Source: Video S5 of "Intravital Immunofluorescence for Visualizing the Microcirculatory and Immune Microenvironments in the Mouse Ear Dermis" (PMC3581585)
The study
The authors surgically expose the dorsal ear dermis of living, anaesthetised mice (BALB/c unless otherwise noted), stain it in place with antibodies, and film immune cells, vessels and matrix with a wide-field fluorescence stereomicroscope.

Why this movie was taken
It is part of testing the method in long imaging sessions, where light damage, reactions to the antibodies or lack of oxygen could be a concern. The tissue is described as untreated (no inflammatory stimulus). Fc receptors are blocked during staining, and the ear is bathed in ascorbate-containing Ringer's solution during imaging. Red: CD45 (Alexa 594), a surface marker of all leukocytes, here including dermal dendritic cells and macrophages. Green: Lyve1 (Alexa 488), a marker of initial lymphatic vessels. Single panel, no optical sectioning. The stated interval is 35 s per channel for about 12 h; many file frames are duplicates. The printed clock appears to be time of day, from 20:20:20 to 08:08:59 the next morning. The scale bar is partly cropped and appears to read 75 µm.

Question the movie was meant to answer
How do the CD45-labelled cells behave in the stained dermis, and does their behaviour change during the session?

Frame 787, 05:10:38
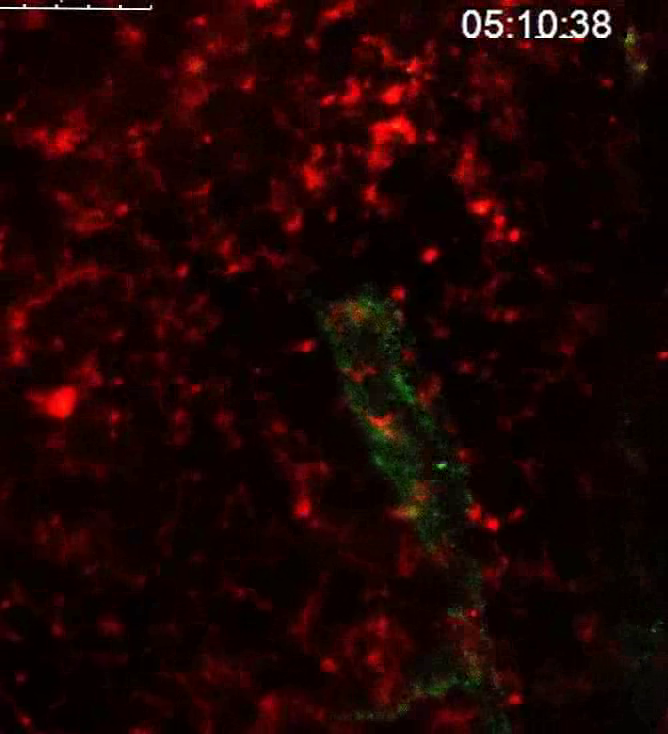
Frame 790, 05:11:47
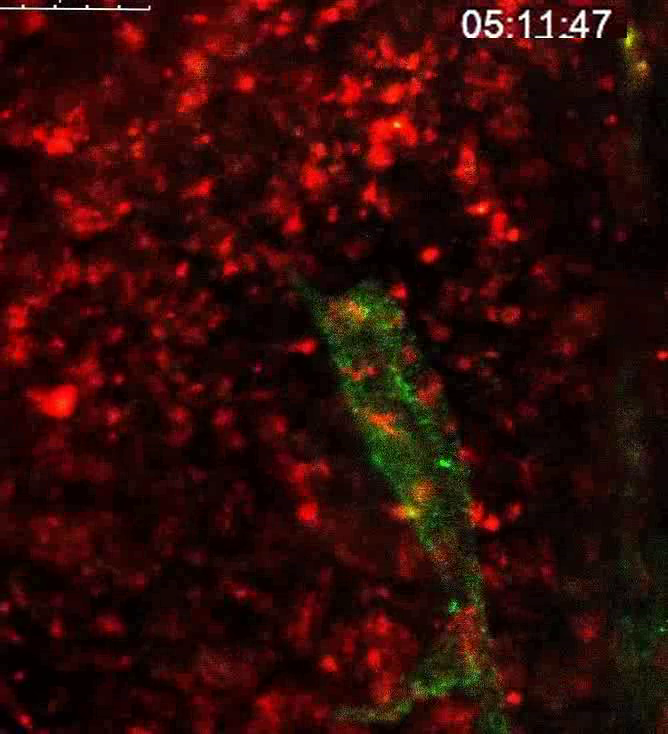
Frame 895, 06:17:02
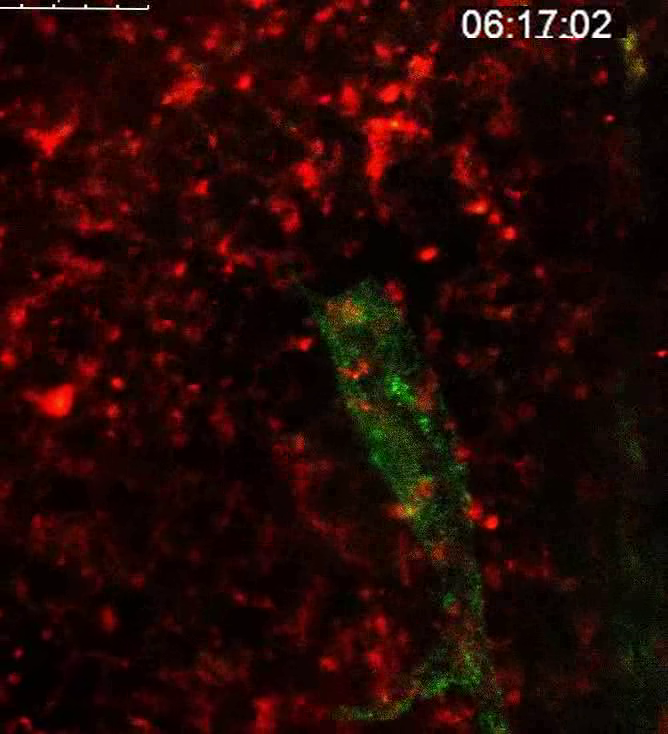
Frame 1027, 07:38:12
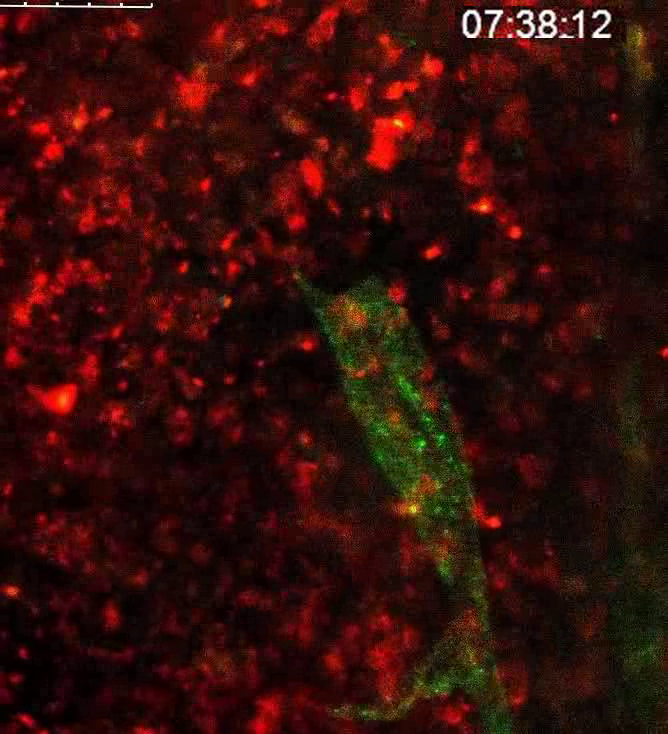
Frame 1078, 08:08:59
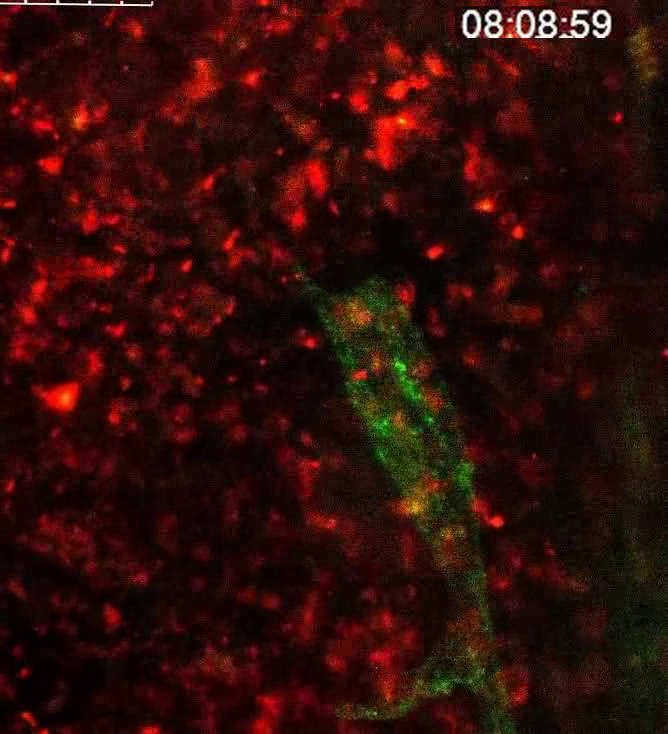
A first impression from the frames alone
A small body with both Lyve1-channel and CD45 signal appears outside the lymphatic and seems to move through the dermis. Seen: at 07:32 a compact body with Lyve1-channel signal next to CD45 signal lies roughly 50 µm outside the vessel wall. At 07:38 a similar double-signal body lies about 25 µm nearer the tapered tip, and at 07:50 one lies a few micrometres further on; by 08:08 only CD45 signal is clear there. Inference: if these are one object, it moves at about 4 µm/min and then slows, close to the speed of the Lyve1-bright bodies inside the vessel outline. The two signals lie side by side at 07:32, as expected if the channels were taken one after the other from a moving cell. The bodies inside the vessel show little CD45, so a double-labelled mobile cell outside it would suggest that leukocytes can pick up or express Lyve1. The earlier notes did not report it. Drifting autofluorescent debris is the main alternative.

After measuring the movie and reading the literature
One roaming immune cell also glows green
In one mouse ear, one small immune cell crawled through the skin for about two hours, touched or passed over a lymph vessel's edge and moved away, glowing in both the immune-cell and the lymph-vessel colour, but the movie cannot tell whether it truly carries the lymph-vessel protein.

The claim kept is small: 1 cell in 1 movie. The tests that would show Lyve1 on it (unstained channel, isotype control, raw channels, a second example) cannot be run on these files, so the cause of its green signal is untested.

The dermis is packed with CD45-stained cells that mostly stay in place beside a Lyve1-stained lymphatic. The first reader saw a small two-coloured body in a few stills and guessed that it was one moving cell. That holds. A compact CD45 spot was followed in 54 of 54 decoded frames from 925 to 1031, and less certainly from about 809 to 1070. It wanders, reverses and pauses, at a median 2.7 and at most 9.2 um/min (scale inferred). Its neighbours look fixed by eye; the numerical jitter test returned nothing.

The longer track adds that the cell overlapped the lymphatic's edge at frames 941-947, came away and loitered before leaving. Wide-field imaging cannot say whether it touched, entered or passed over the vessel.

Is the green real? On average, yes. Against CD45 spots of equal brightness its green-to-red ratio is 0.34 versus 0.10, and green minus blue +11 versus -9. None of 146 sharpness-matched controls exceeds a ratio of 0.30. But several measurements go the other way. Only half of its frames exceed the moving controls' 95th percentile for hue. At 07:32, the first reader's key frame, hue at the red peak is -6, no different from controls, and through 985-1013 it is weak. Grey fringes at 997-999 and 1017 are probably compression errors. The clearest frames away from the wall are 1019-1031. The colours nearly coincide on average, so the side-by-side look is not evidence of channel delay.

What the green means is open. It preceded the contact at 941-947, so that contact did not create it. Lyve1 antibody complexes bind tissue immune cells without Fc block, and blocking removes this largely; autofluorescent macrophages exist in mouse skin. Either explains one yellow cell more cheaply than Lyve1 expression or transfer, although Lyve1-bearing macrophage-like cells are known in embryonic dermis.

The paper mentions migrating CD45 cells but not this one in the passages read; Figs 2, 7 and 8 do not show it, and the other figures were not opened. No statement about leukocytes as a group follows from one cell.

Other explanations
Probabilities with the best explanation (0.43 label, 0.25 autofluorescence) sum to 1.
1. Ingested or Fc-bound Alexa 488 complexes, 0.43. For: Fig 2a; green lasts for hours; one cell only. Against: Fc block; no isotype control.
2. Autofluorescent leukocyte, 0.25. For: autofluorescent CD206+ phagocytic macrophages in mouse skin (PMC9619110); centroids nearly coincide. Against: those are tissue-resident macrophages, this cell is small and mobile; authors say stain exceeds background fluorescence.
3. Codec chroma error or red bleed-through, 0.17. For: grey flashes at 997-999 and 1017; weak hue at 985-1013; coincident centroids; half of frames within the moving controls' range for hue. Against: sharpness-matched CD45 spots lack it (0 of 146 above G/R 0.30); green minus blue +17 to +35 at 1019-1031, about 40 um from the wall.
4. True Lyve1 expression by a leukocyte, 0.08. For: Lyve-1+ macrophage-like cells in embryonic dermis. Against: only one such moving cell.
5. Lyve1 or label taken from lymphatic endothelium, 0.04. For: wall overlap at 941-947. Against: green before it.
6. Unrelated flashes or passive debris, 0.03 (rounded). Against: continuous, reversing track.

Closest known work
Nearest opened: PMC3581585 (source): same movie; reports mobile dermal DCs among sessile CD45 cells, and Lyve1 antibody complexes on immune cells without Fc block. Left as new: only the description of one mobile CD45 cell with a 488-channel excess and its path to and from the wall.
PMC9619110 (opened, passages): autofluorescent phagocytic macrophages in mouse skin by flow cytometry; same tissue, ready explanation; no live movement.
PMC2375885 (opened, passages): Lyve-1+ cells co-expressing CD11b or F4/80 in embryonic dermis and beside lymphatics, CD45 cited from earlier work; fixed embryos, not adult.
PMC6440485 (abstract only): DCs and T cells arresting in lymphatic capillaries of inflamed ear skin.
PMC8008951 (abstract only): DCs dock to endothelial LYVE-1 through hyaluronan; contact, not transfer.
PMC8956626, PMC11141485 (abstracts only): LYVE-1+ macrophages in dental pulp and mammary stroma.
PMC8151334 (abstract only): trogocytosis between immune cells.

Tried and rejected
Automatic nearest-peak tracking lost the cell; replaced by hand seeds with local refinement. That refinement used red plus green, which favours green pixels, so the main comparison uses red peaks near the track instead.
The first control set put the cell anywhere from the 32nd to the 100th percentile per frame; it mixed in clusters and did not match motion. Later controls exclude the vessel and the cell's corridor; the corridor was excluded from frame 825 in a check and from 785 in a check.
Idea that the cell turned green at the wall (941-947): rejected, excess was present before; the +41 to +78 there includes vessel signal.
Channel-delay test: offset small and codec-affected, does not identify the label.
Static-neighbour jitter test returned no spots, so the stability of neighbours is judged by eye only.

